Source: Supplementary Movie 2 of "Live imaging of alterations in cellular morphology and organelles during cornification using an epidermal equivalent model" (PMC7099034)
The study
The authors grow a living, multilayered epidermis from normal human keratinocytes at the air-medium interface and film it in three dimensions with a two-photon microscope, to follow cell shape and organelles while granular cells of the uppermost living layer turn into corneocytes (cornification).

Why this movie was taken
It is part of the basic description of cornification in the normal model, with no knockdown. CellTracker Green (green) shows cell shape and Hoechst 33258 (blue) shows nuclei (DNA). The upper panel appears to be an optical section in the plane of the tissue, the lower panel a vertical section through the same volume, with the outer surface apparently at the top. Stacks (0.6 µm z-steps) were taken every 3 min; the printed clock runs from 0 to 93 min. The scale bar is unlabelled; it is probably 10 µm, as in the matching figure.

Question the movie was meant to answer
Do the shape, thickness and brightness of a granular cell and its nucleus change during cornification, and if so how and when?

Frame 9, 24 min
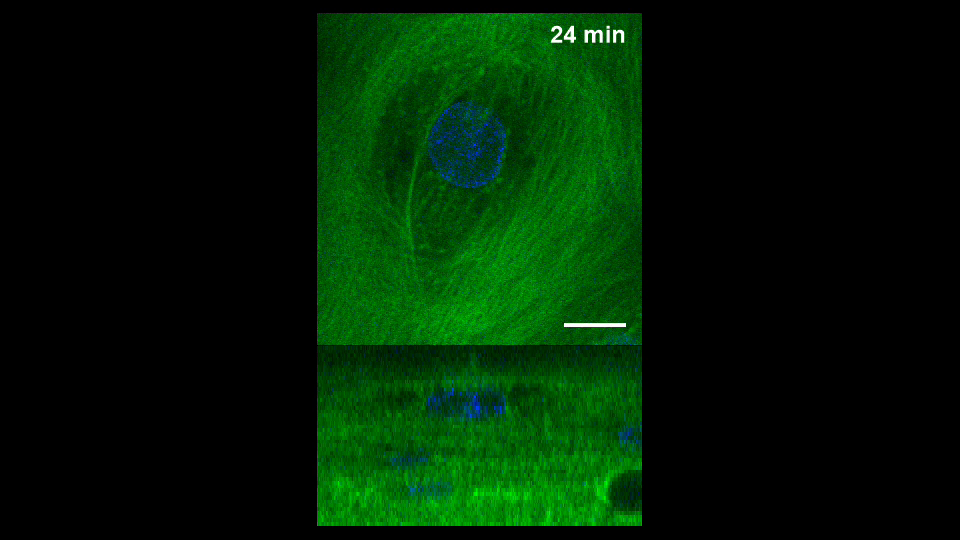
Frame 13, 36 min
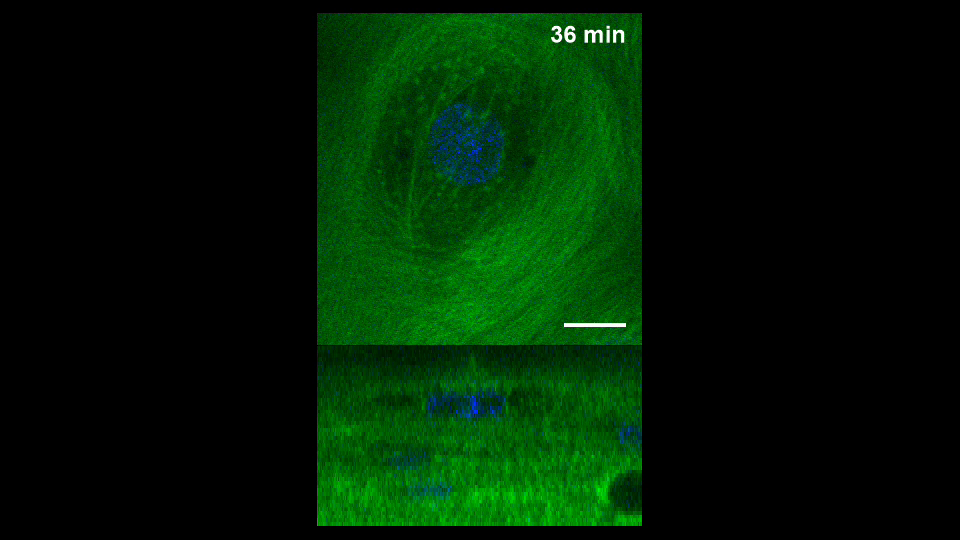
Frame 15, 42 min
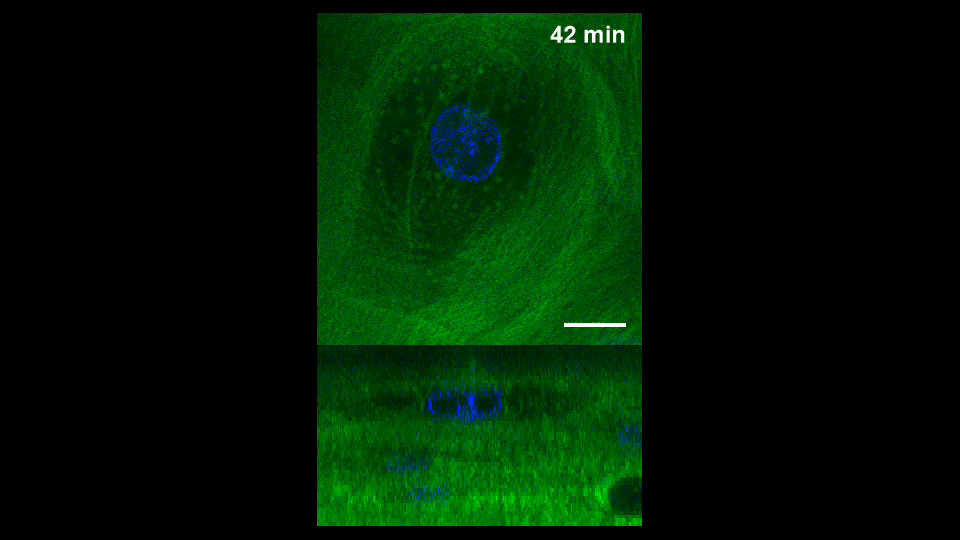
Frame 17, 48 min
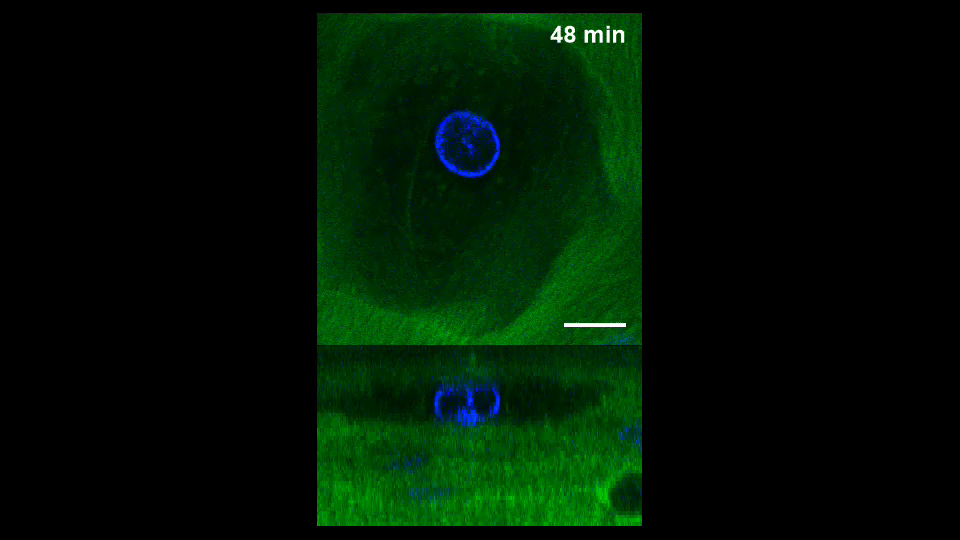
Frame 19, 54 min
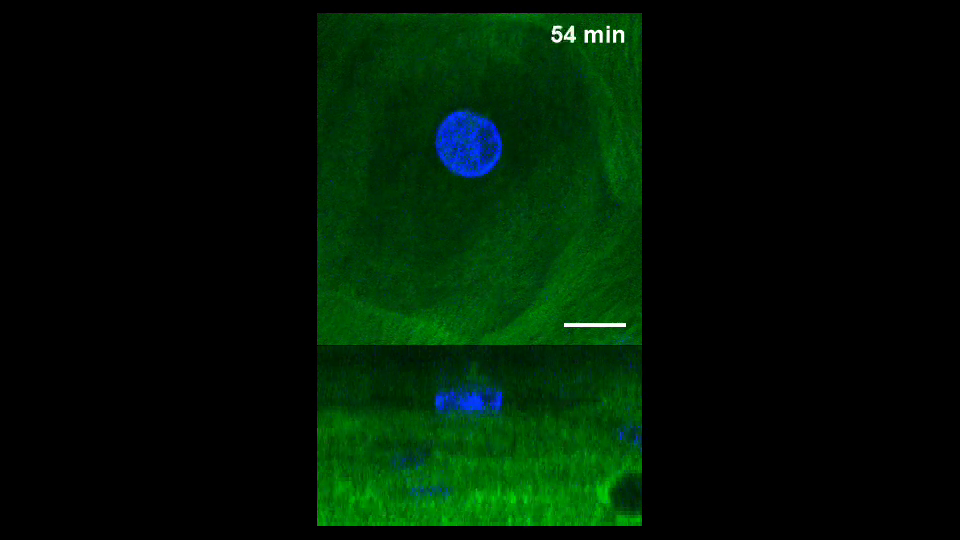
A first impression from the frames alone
Dye-rich puncta stand out just before and during the cytoplasmic dye loss, then fade later than the cytosol. Seen: a few puncta ring the nucleus early on. From 33 min many more are resolved, and they stay distinct at 39-45 min while the surrounding cytoplasm dims; by 48 min only faint traces remain. Note 3 attributed them to a higher optical level. At 39-45 min, however, the Hoechst rim is visible again and the puncta are still numerous, so optical level alone is a weaker explanation. Known: keratohyalin (filaggrin) condensates are pH-sensitive and disperse near cornification. Inference: the puncta could be protein condensates or vesicles whose dye is protected from whatever dims the cytosol, and their later fading could mark dissolution or loss of that protection. Lower background and swelling of the cell could also make unchanged puncta easier to see.

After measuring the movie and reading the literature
Glowing specks appear as the focus shifts
In one filmed skin cell about to become a dead surface cell, small dye-rich specks are real, but about half of those seen at 33 minutes were already visible earlier, and much of their sudden appearance coincides with the tissue moving about a micrometre through the imaged slice; whether they really fade later than the rest of the cell cannot be settled from this movie.

This report rests on one cell, and the decisive test, a level-matched series from raw z-stacks with a marker, cannot be run on this movie. My within-movie test of focus level against dot strength before onset was not significant (r=0.40, p=0.22).

While a granular cell cornifies it swells, loses CellTracker Green (CTG) signal and then flattens. The first reader saw dye-rich dots multiply from 33 min and outlast the cytosolic dye. The dots are real: compact, about 0.9 µm wide and well above dark-spot noise.

Their sudden rise is doubtful. The upper panel is a fixed plane of the stack, but the tissue moves through it: at 33 min deep layers shift by 4 px and the plane goes from below to above the nuclear top. Of 42 dots in that frame, 52-55% match dots at 6 or 27 min, against 24-33% in lower-plane frames, 5-7% by chance and a practical ceiling of 64-69%. The reader discounted focus because the Hoechst rim returned at 39-45 min, but the level was still high; the nucleus had expanded in depth. Level is not the whole story on present evidence: counts do not follow the shift frame by frame, and dots picked at 45 min are visible more often at 33 min than at 6 or 27 min (84% against 55-59%).

Whether they fade later is unresolved. By 39 min the cytosol has lost 21%; dots lost 4-7% in three of four independently picked sets and 27% in the fourth. By 42-45 min dot losses are 14-40% against 28-40%. The unknown black level favours a lag; the change of plane at 48 min confounds the end.

The dots keep their places before onset (79-95% of 19 through frames 1-11), unlike the paper's LysoTracker vesicles. Keratohyalin granules or upper-surface folds remain possible; neither was tested. The pattern is confirmed in none of two testable movies: Movie 5 is half masked, and Movie 11 shows no rise and no clear control/knockdown difference.

The paper does not mention the dots, though Fig. 1c shows them faintly. Keratohyalin loss on acidification is already reviewed in print. I conclude that the dots are real, that much of their timing probably reflects optical level and contrast, and that protected dye or dissolution is not supported here.

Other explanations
1. Keratohyalin condensates as the identity of the puncta. For: granular cell, submicron-to-micron size, persistence in place, loss around cornification, published pH-sensitive loss of keratohyalin. Against: no marker; siNC and siFLG do not differ in my counts (1 cell each). 0.35. As delayed dissolution or dye protection shown here: 0.12; for it, the smaller loss to 39 min in 3 of 4 sets; against it, the 38-40% losses in the 42- and 45-min sets.
2. Folds, ridges or junctional spots at the upper cell face or overlying corneocyte. For: more are matched in high-plane frames; some lie in rows beside a bright line that also outlasts the dimming. Against: many are scattered round spots. No test separated this from 1. 0.35.
3. Acidic vesicles. For: similar look to LTR dots. Against: LTR vesicles move until just before the shape change, while 79-95% of 19 frame-4 spots persist through frames 1-11. No LTR in this movie, so untested. 0.15.
4. New assembly at 33 min. For: stronger detection of 45-min spots in frame 12 than in frames 3 and 10. Against: coincident axial shift and earlier matches. 0.1.
5. Compression or noise as the whole cause. Against: persistence and bright/dark asymmetry. 0.02.

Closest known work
PMC7099034 (source, opened): same cell and CTG dimming; puncta not discussed. PMC10744242 (review, opened passages), the nearest on biology: keratohyalin granules disappear with intracellular acidification in SG1 cells; same stage, but no CTG and identity unproven here. PMC12468283 (review, opened passages): keratohyalin as condensates dissolving on a pH drop, citing Quiroz 2020 and Matsui 2021, which I did not open. PMC5854575 (not opened, abstract only): filaggrin-actin scaffolds; a lead only. No paper found on CellTracker puncta in cornifying cells in a limited search. Left as new: only an unmentioned sighting of CTG-bright dots in one cell.

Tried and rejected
Movie 11 detector at threshold 8 found almost nothing in either condition; lower thresholds gave about 2:1 bright/dark in both. My shift measure for Movie 11 returned 0 everywhere, probably dominated by static structure, so it is not evidence of no drift. A first blob script failed. Excess in the frame used for picking is inflated (24.7 at frame 12, 20.3 at 42 min) and was not used. The frame-to-frame map correlation includes filaments, so immobility rests on punctum persistence instead. With a +-3 px search the control-subtracted excess is smaller and noisier (set 3+10: 9.6, 10.4, 9.0, 8.5, 6.9, 3.6 at 33-48 min; ratio 0.13-0.16 to 45 min), again allowing a small lag. Bleaching or a global gain change is unlikely: a neighbouring region stays at 72-75 from 33 min on, although the layers beneath the cell also dim, 116 to 98, at 33-48 min. Lateral drift is about 1 px per step.

